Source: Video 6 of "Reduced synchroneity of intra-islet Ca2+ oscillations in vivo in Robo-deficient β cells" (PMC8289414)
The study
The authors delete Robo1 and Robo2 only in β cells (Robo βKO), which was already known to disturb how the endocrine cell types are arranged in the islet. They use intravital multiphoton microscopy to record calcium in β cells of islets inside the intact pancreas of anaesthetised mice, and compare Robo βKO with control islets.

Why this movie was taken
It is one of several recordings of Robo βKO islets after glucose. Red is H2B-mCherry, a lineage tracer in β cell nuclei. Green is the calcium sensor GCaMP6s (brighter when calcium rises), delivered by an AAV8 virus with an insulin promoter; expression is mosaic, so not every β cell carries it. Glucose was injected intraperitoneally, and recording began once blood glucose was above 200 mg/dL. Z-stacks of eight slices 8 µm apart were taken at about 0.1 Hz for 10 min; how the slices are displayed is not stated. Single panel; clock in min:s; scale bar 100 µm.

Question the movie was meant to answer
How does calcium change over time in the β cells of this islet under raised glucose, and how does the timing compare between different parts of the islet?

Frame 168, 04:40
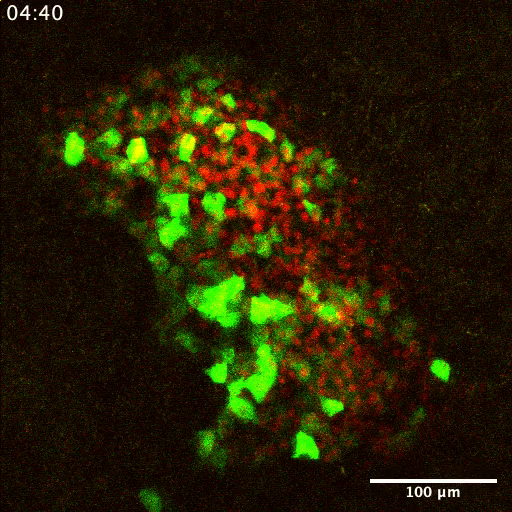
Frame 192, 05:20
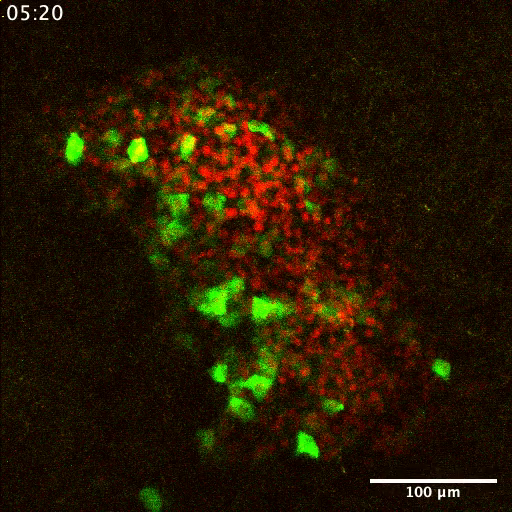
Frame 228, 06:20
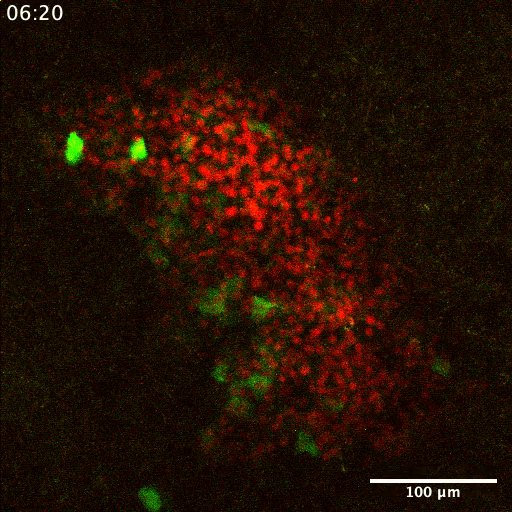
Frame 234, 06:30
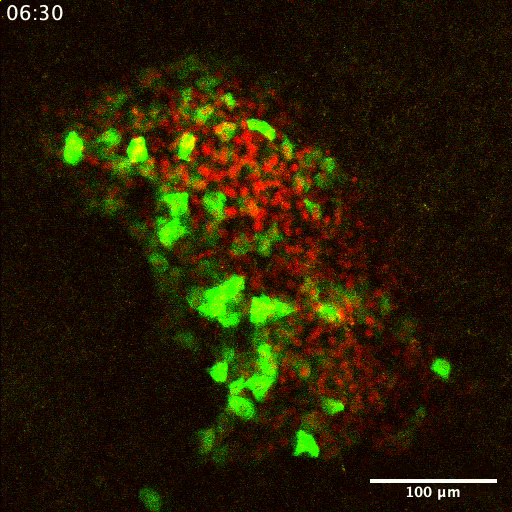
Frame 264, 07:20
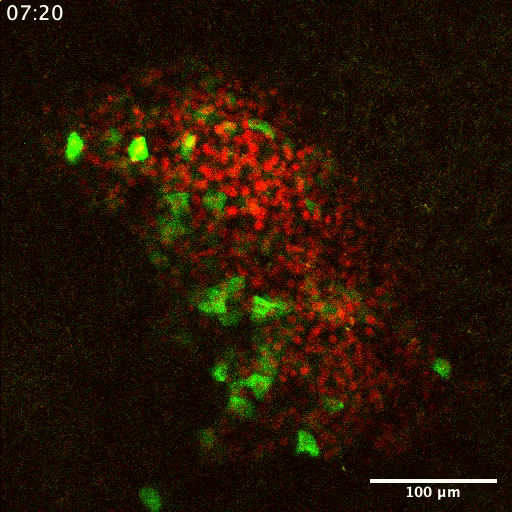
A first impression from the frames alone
A local burst among usually late cells at 06:10 fails to recruit the islet, 20 s before the fourth shared rise. Seen: at 06:10 the elongated far-edge cell and several upper-pole neighbours brighten while the flank clusters and the opposite pole stay low. By 06:20 they have faded, as the outermost polar cell surges. The whole islet fires by 06:30, and some of the cells that fired at 06:10 are still below their usual plateau then. In the other resolved rises (02:30, 04:30, 08:10) these cells trail. Known: gap-junction coupling lets depolarisation spread, and cells that have just fired can be partly refractory. Inference: this is an aborted wave that started outside the usual early group. It may show a subregion coupled well within itself but weakly to the rest, or a network not yet excitable enough to be recruited. The next rise also lacks the visible mid-flank lead, so the failed burst may have altered its order. It is a single event in one sample.

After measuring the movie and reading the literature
One corner of an islet flickers alone
In one image, 20 seconds before a whole mouse islet fires, about 20 neighbouring spots of insulin-making cells at one edge briefly raise their calcium while the rest stays quiet; this was seen once.

What could not be tested comes first: raw slices, fast imaging and coupling measurements are absent, so cause and mechanism are open.

This islet pulses as a unit about every 105-120 s. The first reader noticed that 20 s before the fourth pulse a group of far-edge cells flickered alone. The flicker is real, but seen in 1 of 60 distinct images and 1 of 4 complete intervals. The crescent-shaped cell jumps to 117 from 50 and falls back to 60, against a plateau near 200. In all, 20 of 61 upper regions respond, median 0.11 of plateau, in a patch roughly 95 by 116 µm. Drift is below a pixel. Red hardly changes across the patch, though the crescent shows a small red rise, probably bleed-through.

The main danger is the scan. Slices are taken in turn and the burst cells lie mainly in the first ones, so a very short wider event could look local. In the authors' z3 map, matched by eye, 5 of 5 burst positions respond and 0 of 7 lower positions do; one patch-edge position is marginal at 0.055. This favours an event bounded across the tissue. Against that reading, burst cells also fall late in all five pulses, as early-scanned cells would. I keep about 15% for this rival.

The interpretation holds in part. Burst cells trail significantly in 2 of 3 resolved rises, and some are early. A local event that did not spread is the best reading. The claimed after-effects are not seen in the one following pulse: the burst cells are not behind at 06:30, order follows the usual one, and the interval is unchanged. The missing flank lead is explained by that image catching the rise later. The polar cell that surges at 06:20 also led at 04:20.

The islet halves also separate during plateaus, but control video 1 shows similar dips. No isolated patch event was found in 0 of 2 testable movies, so nothing can be said about Robo.

The source paper plots the bump, unremarked in the text I read, in 2 of 4 traces from this movie. Fig 5, which may include this islet in a network map, was not opened. Slice work already describes events of varying size whose reach depends on excitability and coupling, and 3D imaging shows shifting starting edges. What is left is one in vivo example. The useful next step is counting such events per genotype in raw stacks.

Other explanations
1) Slice-time aliasing of a brief, wider event (about 15%). The most serious. Burst cells lie mainly in the first slices, scanned at a different moment from the flank.
For it: the burst set falls late in all five pulses (e.g. 0.74 v 0.63 at 05:10), as cells scanned first would; among upper cells, rise and fall fractions are weakly negatively related (rho to -0.35, and to -0.55 for 00:40); early and late groups differ at 07:00 (0.66 v 0.74).
Against it: same-slice comparison (0 of 7 lower z3 positions; 3 near-flank positions 0.015-0.020, one noise-level at -0.038, one uninformative because its amplitude was 12). One marginal z3 position, (206,213), gave 0.055: it belongs to the patch edge. Early and late cells differ by 0.6 on rises but at most about 0.08 on most falls. Slice matching was by eye; z1 and z2 were not tested separately.

2) Local stimulus: nerve, vessel or paracrine (about 10%). Untested.

3) Motion, focus or bleed-through (under 3%). Sub-pixel drift and burst-set red +1.2 v green +16; but the crescent red rise is noted above.

4) Refractoriness or reordering of the next pulse (under 5%). Looked for and not found in the one following pulse; effects shorter than 10 s would be missed.

5) Robo-specific defect. Cannot be judged from one event.

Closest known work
Nearest, opened at keyword passages: PMC5743929. Mouse slices and a model; calcium activity in clusters of different sizes, limited to small subgroups of cells in low-stimulation phases, wave reach set by neighbours' metabolic state and local connectivity; suggests localised events might exist in vivo. Same: partial events. Left as new: one in vivo example, a patch firing in the trough of a slow whole-islet rhythm.

PMC6624746 (opened at passages): distributions of relative wave sizes at two glucose levels, in slices. Same kind.

PMC11820133 (opened at passages): 3D light-sheet; leaders at the periphery, wave axis rotates between oscillations. Same: shifting peripheral origin. Differs: no failed event in the passages read.

PMC3554663 (opened at passages): local rises are not communicated until most cells are metabolically active; this concerns first activation.

PMC8289414 (source, opened): plots the bump without comment in the passages read.

Not opened: PMC9506623, PMC9829482, PMC3585390.

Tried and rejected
Motion and refocusing: rejected, with the crescent red rise put down to bleed-through. Duplicated frames: 60 real images, so the event is one sample. Slice aliasing: weakened by same-slice cells but not excluded, since rise/fall timing is mixed. Refractoriness, altered order and altered interval: not found. Lower ROI (453,314) rose 10.7 at 06:10 with red +7.6; a disc near it showed no rise (-0.013), so it is treated as motion. Smaller counts (5-7 ROIs) in other troughs, e.g. 00:10 and 04:00, were not followed up. ROIs on the scale bar and background were removed.

